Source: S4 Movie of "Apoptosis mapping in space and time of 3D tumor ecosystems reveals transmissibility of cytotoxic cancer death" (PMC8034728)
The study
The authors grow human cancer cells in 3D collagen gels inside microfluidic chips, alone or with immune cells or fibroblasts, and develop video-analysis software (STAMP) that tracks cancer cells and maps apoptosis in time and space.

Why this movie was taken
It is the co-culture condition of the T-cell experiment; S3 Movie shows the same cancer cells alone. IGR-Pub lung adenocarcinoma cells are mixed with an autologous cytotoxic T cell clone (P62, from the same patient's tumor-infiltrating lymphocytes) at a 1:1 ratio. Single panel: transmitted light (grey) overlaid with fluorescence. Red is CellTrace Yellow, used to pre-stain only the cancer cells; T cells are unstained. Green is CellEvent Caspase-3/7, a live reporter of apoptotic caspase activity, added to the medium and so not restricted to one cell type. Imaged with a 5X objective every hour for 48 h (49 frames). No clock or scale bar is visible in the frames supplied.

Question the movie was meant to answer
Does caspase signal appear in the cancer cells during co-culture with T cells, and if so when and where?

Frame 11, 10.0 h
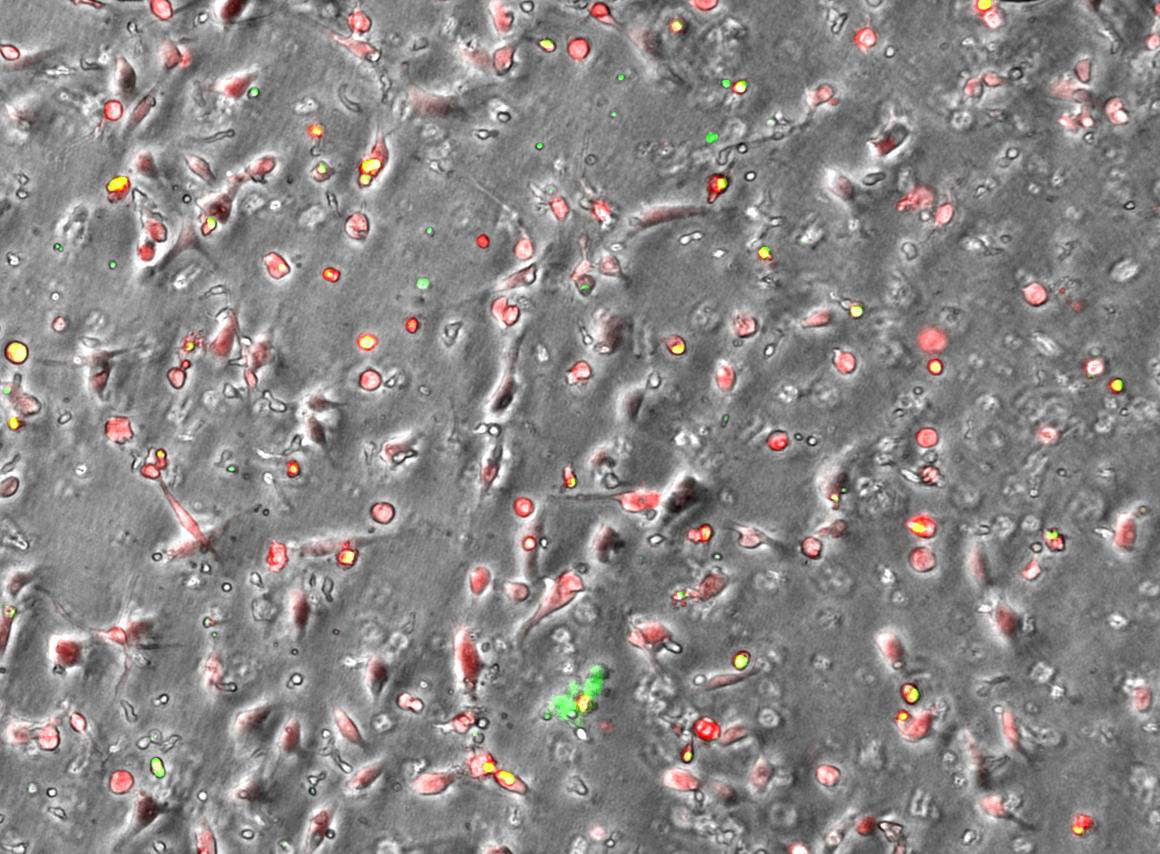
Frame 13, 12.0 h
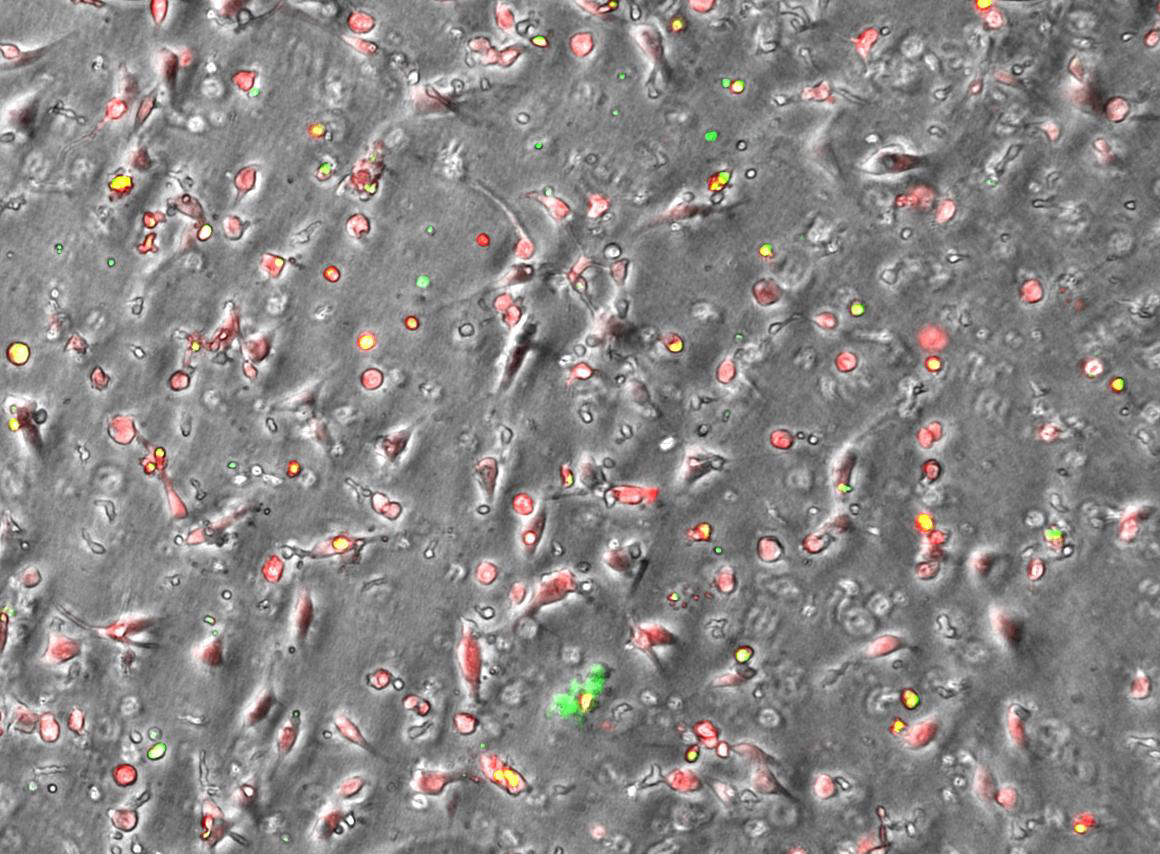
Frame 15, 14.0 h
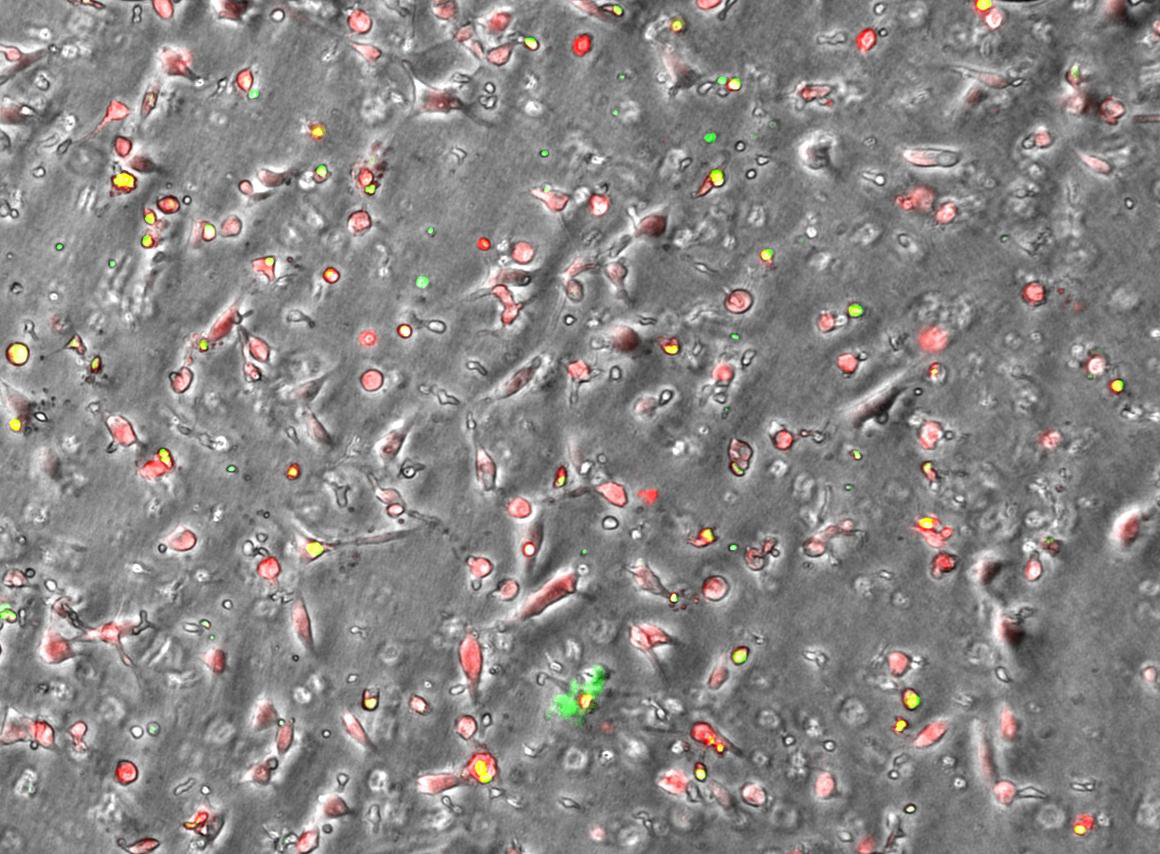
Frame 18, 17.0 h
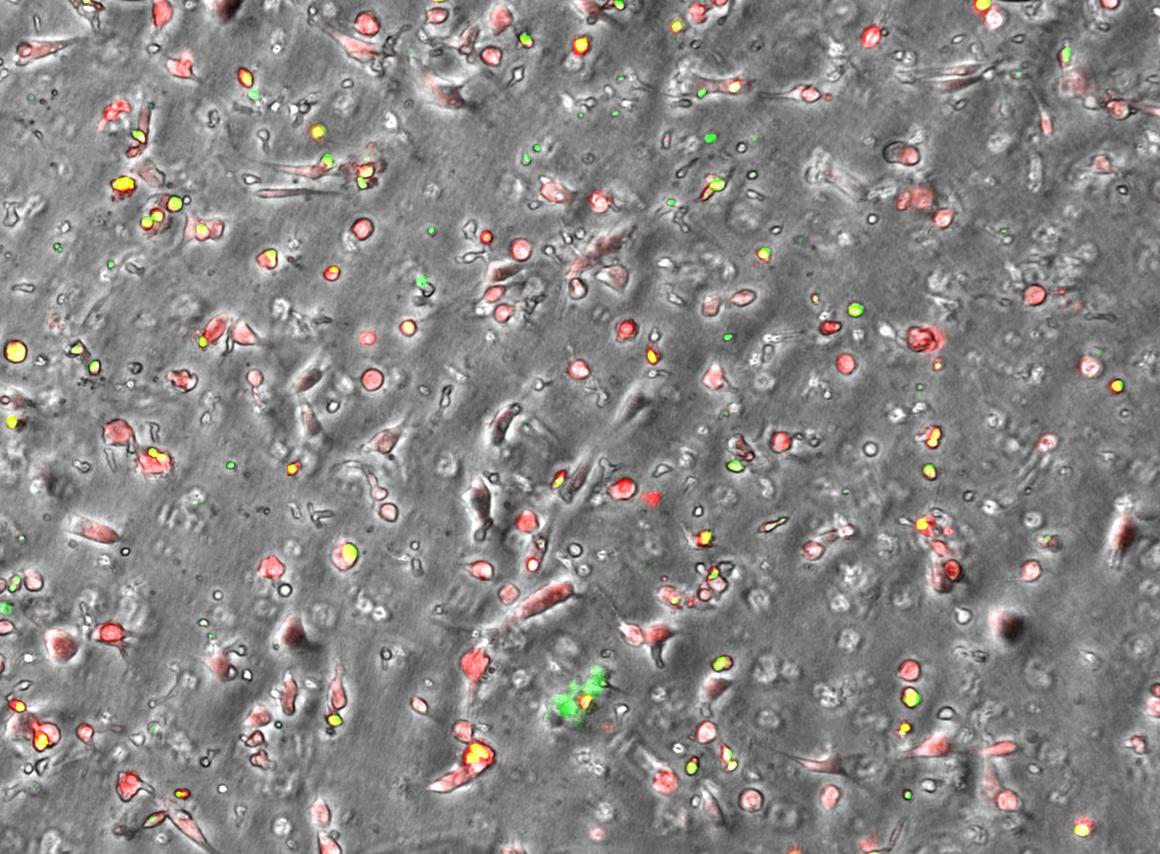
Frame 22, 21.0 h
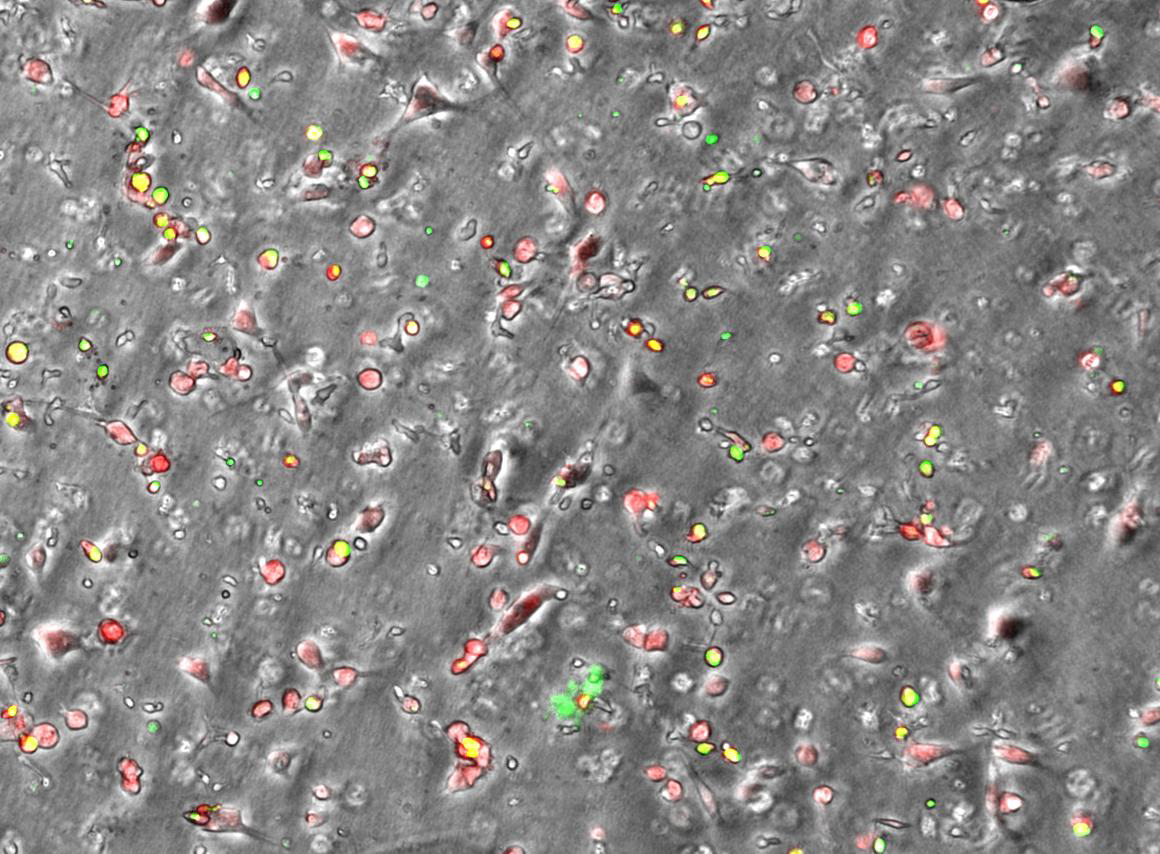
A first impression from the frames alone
A motile cancer cell carries a caspase-positive body for about 36 h without visible degradation. Seen: a spread cell meets the corpse at about 10 h, holds its positive body by 12 h, extends, rounds, and is a tapered spindle with the body still bright at 45-48 h. Known: cancer cells can take up dead neighbours. The unusual part is persistence: in professional phagocytes, corpse material is normally acidified and degraded much faster. Inference: slow corpse digestion, or a corpse attached outside. It also makes a living cell score as apoptotic for most of the movie.

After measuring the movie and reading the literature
Cancer cell carries a dead neighbour's remains
In one movie, one lung cancer cell meets a dying neighbour and then carries its caspase-positive core, probably inside it, keeping a shrunken bright remnant about 36 hours later when it has re-spread into a spindle.

One cell in one movie shows this event clearly. Whether the body is truly inside, whether it is digested, and whether the carrier is alive could not be tested: there is one 5X plane and no membrane, lysosome or viability marker.

At x 340, y 550 a ragged, red, immobile cancer cell turns caspase-positive at about frames 5-10. A pale, spread cancer cell reaches it at frames 10-11, and at frame 12 the two are joined. From frame 13 a smooth, red-rich, green body travels off with the spread cell, leaving granular debris behind. The cell rounds for about 27 hours, then becomes a spindle with the body at its middle. The body moved about 2 px per hour before contact and 7.5 px after, above drift. It was positive before contact and is redder than the host cytoplasm, so it most likely comes from the corpse.

Three results go against the first reader or against my reading. First, 'no visible degradation' fails: green rises threefold after contact, then halves between frames 28 and 30 and stays roughly flat, without a whole-movie step. Its late-to-early ratio, 0.27, is the lowest of 35 long tracks. Second, in an enclosure test host red surrounds the body almost completely in only 10 of 39 frames, and at frames 15-23 only about half, close to other bodies. Later it is well above them: 58-100% at frames 45-49 against a median of 8%. Third, the rise in green is unexplained, and the display is clipped.

Best reading: uptake of an apoptotic sister cell with slow, partial loss of its signal (0.65). A corpse held outside is the main rival (0.2), then caspase activation in the host itself with recovery (0.1).

No clear mobile repeat was found in S1, S3 or S5; S1 and S3 each have one possible stationary case, and S5 was only sampled. S4 has one more likely carrier. No role for T cells can be claimed.

The paper's text as read, Figs 3, 4 and 6, and the two reviewer responses do not report a carrier. Its rule calls a track dead when green first passes a threshold; that this cell was so counted is inference. Cancer cells engulfing neighbours is known, and in senescent breast cancer cells breakdown took about 7 hours. What is left is a single long-lasting remnant: a new case of a known kind.

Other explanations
1. Corpse stuck to the outside and dragged: about 0.2 (raised). For: at frames 15-23 the body is at the edge, enclosed 42-58%, with green reaching the outline; bodies elsewhere appear held at the surface (upper left, frames 9-24). Against: mid-cell at frames 27-32 and 45-48 with the outline around it.
2. The cell's own caspase activation followed by recovery, alone or added to uptake: about 0.1. For: green area grows from 82 to about 210 px after contact and the cell rounds for about 27 h. Against: distinct red-rich body already at handover (frame 13); red-rich signal never exceeds the corpse's original amount; body position in the cell shifts.
3. Wrong identity at frames 15-17 or 37-40: about 0.05. For: hourly frames, 39 px step, small positive bodies passing at frames 33-43. Against: no other large bright body nearby; passers-by are separate in the hourly sheet.
4. Drift, splice or repeated frames: not supported; every frame differs and shifts are small.

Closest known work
NEAREST OPENED: PMC9632905 (passages): senescent, doxorubicin-treated MCF-7 cells engulf neighbouring cancer cells. Same: homotypic engulfment, predator rounding, prey repositioning. Different: untreated prey, drug-induced senescence, degradation of about 7 h. Left as new: one lung cancer cell in a 3D T-cell co-culture whose caspase-positive cargo is still bright about 36 h later.
PMC6695441 (passages): non-professional phagocytosis is general in normal cell lines; cites cannibalism in lung cancer.
PMC3485219 (passages): in smooth muscle cells, phagosomes with aged red cells reach lysosomes late; other cargo, short times.
PMC8325834 (passages): lung epithelial, fibroblast and cancer lines engulf leukocytes at about 1-8%.
PMC12095279 (passages): T-cell assay that counts red/green double-positive area as apoptotic targets; no text on engulfment in the passages found.
PMC4922577, PMC5712531: search openings only, not opened; corpse processing in fly ovary.

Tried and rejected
The lower-left cluster and the corpse at about 192,343 were first taken as the site; neither ends as a spindle with a bright body. Automatic linking failed at frames 15-16 and switched object at frame 39; redone with guided positions. Search for moving positive bodies: 118 tracks of 10 or more frames in S4, median step 3.34 px, against 1.59 in S3 (31 tracks) and 1.32 in S1 (29). This does not single out carriers: this track ranks eighth by step, and other fast ones inspected (221,66 and 503,269) are shrunken positive cells, not carriers. S3 about 1030,345 is a dying cell; S1 about 40,420 brightens and fades in place. The enclosure test did not separate this body from others at frames 15-23.

